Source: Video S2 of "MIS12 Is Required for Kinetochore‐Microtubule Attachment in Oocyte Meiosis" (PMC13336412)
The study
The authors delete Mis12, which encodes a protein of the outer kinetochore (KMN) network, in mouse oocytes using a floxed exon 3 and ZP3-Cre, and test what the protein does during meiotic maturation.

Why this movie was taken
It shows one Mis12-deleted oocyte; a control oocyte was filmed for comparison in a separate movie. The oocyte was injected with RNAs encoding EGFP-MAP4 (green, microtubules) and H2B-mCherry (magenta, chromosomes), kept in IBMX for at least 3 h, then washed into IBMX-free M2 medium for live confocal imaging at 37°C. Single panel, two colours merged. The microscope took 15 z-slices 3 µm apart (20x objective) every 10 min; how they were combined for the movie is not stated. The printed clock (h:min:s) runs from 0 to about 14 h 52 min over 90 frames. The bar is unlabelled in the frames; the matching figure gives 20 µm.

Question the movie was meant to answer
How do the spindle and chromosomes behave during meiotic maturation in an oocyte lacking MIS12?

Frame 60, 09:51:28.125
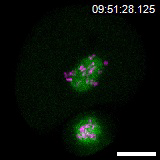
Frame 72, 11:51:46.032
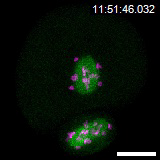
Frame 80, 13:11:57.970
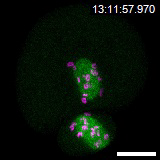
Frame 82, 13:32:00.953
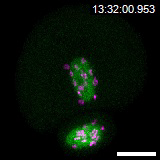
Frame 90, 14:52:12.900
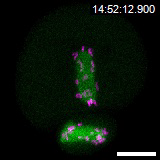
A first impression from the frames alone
The meiosis II spindle stays deep and turns end-on to the polar body instead of settling beneath the cortex. Seen: the rebuilt spindle is oblique at 09:41 to 10:11, then turns until its long axis points at the polar body. At 14:52 one pole is about 5 µm from the cleavage-side cortex and the other reaches to or beyond the middle of the oocyte. Known: a normal mouse meiosis II spindle usually lies close beneath the cortex and parallel to it, held by chromatin-induced (RanGTP) actin organisation. Inference: chromosomes strewn along the spindle may give too diffuse or too distant a chromatin signal to build a cap that captures the spindle, so failed alignment would also become failed positioning. A telophase spindle left deep after the large polar body formed is a simpler alternative. The notes measured the rotation but did not treat the final orientation as abnormal.

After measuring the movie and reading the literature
Second meiotic spindle sits deep in MIS12-deleted egg
In one mouse egg lacking MIS12 the second division spindle lies deep in the projected image and turns end-on to the polar body; a second deleted egg also has a deep spindle, but none of the five other eggs ends its movie end-on as this one does, and the cause is untested.

What cannot be tested comes first. These are flat projections, so depth is an upper bound; no cortical marker was filmed; the source figures were not available. Cause is therefore inference.

After the first division a mouse egg normally holds its second spindle close and parallel to the cell edge. In this MIS12-deleted egg the spindle axis swings from about 37° to about 5° relative to the polar body. Its chromosomes stay about 17-20 µm from the nearest projected edge of a cell 63 µm across, and the inner pole passes the cell's middle. The outer pole ends 4.4 µm from the cleft on raw profiles, or about 8 µm by smoothed masks. So the centre and inner pole are deep; the outer pole is not clearly deeper than in controls.

Depth and orientation behave differently. Both plain deleted eggs (2 of 2) are deep, with medians of 19.4 and 20.6 µm, against 11.1 and 14.3 µm in two controls. Deleted eggs given Nuf2 or Mis12 RNA lie between, the former only 1.8 µm above a control. The end-on finish occurs in 1 of 6 eggs: S6 ends parallel, S3 lies across its flank, S8 starts end-on then turns, and even control S5 becomes oblique. It cannot be called a mutant trait.

The reader proposed that scattered chromosomes signal too weakly to the cortex. S8 gives some support: its plate tightens before it turns. But S6, with the widest scatter, ends parallel and nearer the polar-body side, and S8 is still deep and near end-on once its plate is tight. One egg for and one against settles nothing.

The simpler alternative, a deep start, is somewhat favoured. Telophase chromosomes lie 15.8 µm from the cleft in S2 and about 13.7 µm in S3, versus about 9 µm in controls, and telophase distance ranks with later depth over six eggs. Yet within both like-for-like pairs the order reverses, and S3 sinks from 15 to 21 µm after its spindle forms. The correlation may just restate genotype. The paper reports longer first spindles, and long or slow first spindles are known to go with deep furrows and large polar bodies, although polar-body size did not separate my groups.

The text and supplement I read do not measure second-spindle position. What remains is a real but modest addition: a deep second spindle in two deleted eggs, with orientation variable and mechanism open. Three-dimensional depth at telophase and later, with a cortical actin marker, would decide it.

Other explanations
1. Scattered chromosomes weaken cortical capture (about 20%). For: 2 of 2 plain deleted oocytes are scattered and deep; in S8 the plate tightens (spread 5.0 to 1.7 µm) before the spindle turns from 14° to 63° and its offset toward the PB grows from 3.7 to 9.2 µm. Against: S6, the widest scatter (spread 11 µm), ends parallel at 81-86° with offset rising 7.6 to 13.5 µm, after a transient dip to about 40-50°; S8 is still about 17.5 µm deep and 21° when its plate is already tight (spread 2.3 µm, f69-74). Not testable without a cortical marker.
2. Projection or tilt creates the depth (about 15%). For: the stack spans about 42-45 µm of a 63 µm cell. Against: PB, cleft and long spindle are all in the image plane and projected length grows while turning.
3. Anaphase II-like elongation and rotation (about 10%). For: S2 lengthens to 25.6 µm with chromosomes at both ends; activated eggs rotate perpendicular. Against: S6 reaches 32 µm while turning parallel; no second furrow in S2 by the last frame.
4. Free drift of an unanchored spindle (about 10%): fits the inconsistent final angles, and could act with any of the above.

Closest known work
Nearest, opened: PMC7341875, Nampt depletion: long MI spindles, furrowing deep in the oocyte, large PBs. Same: long spindle and weakened asymmetry. Differs: no kinetochore gene, and the passages read do not follow MII spindle position; it says PB size is not set by spindle length alone, which limits its support for my reading.
PMC6168559 (opened): long Mos-depleted anaphase spindles put the midzone deep and predispose to large PBs; it also says most oocytes begin anaphase I perpendicular. MI only in passages read.
PMC12302563 (opened): BFSP1 loss, long MI spindle and large PBs with normal migration; no MII position in passages read.
PMC8448345 (opened): normal MII spindle is kept near and parallel to cortex, cortical actin falls with chromosome distance, rotation after activation.
PMC7253481 (opened): Ndc80-deleted oocytes form bipolar MII spindles; position not in passages read.
PMC4074394 (abstract only): DMSO, large PBs without cap or migration.
Left as new: MII spindle depth in two MIS12-deleted oocytes, in projection; not a new mechanism.

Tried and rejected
Automatic segmentation merged the PB with the oocyte and sometimes measured the PB spindle; discarded and replaced by seeded segmentation checked on overlays. PB size as a predictor of depth: rejected (S3 mask failed, S8 had an outlier, groups overlap). S1 after f89: excluded for overlap. End-on finish as a mutant trait: rejected, 0 of 5 other movies. Scatter as sufficient to prevent a parallel spindle: rejected by S6. Simple retention of telophase depth: weakened by the within-pair reversals and by S3 deepening later.

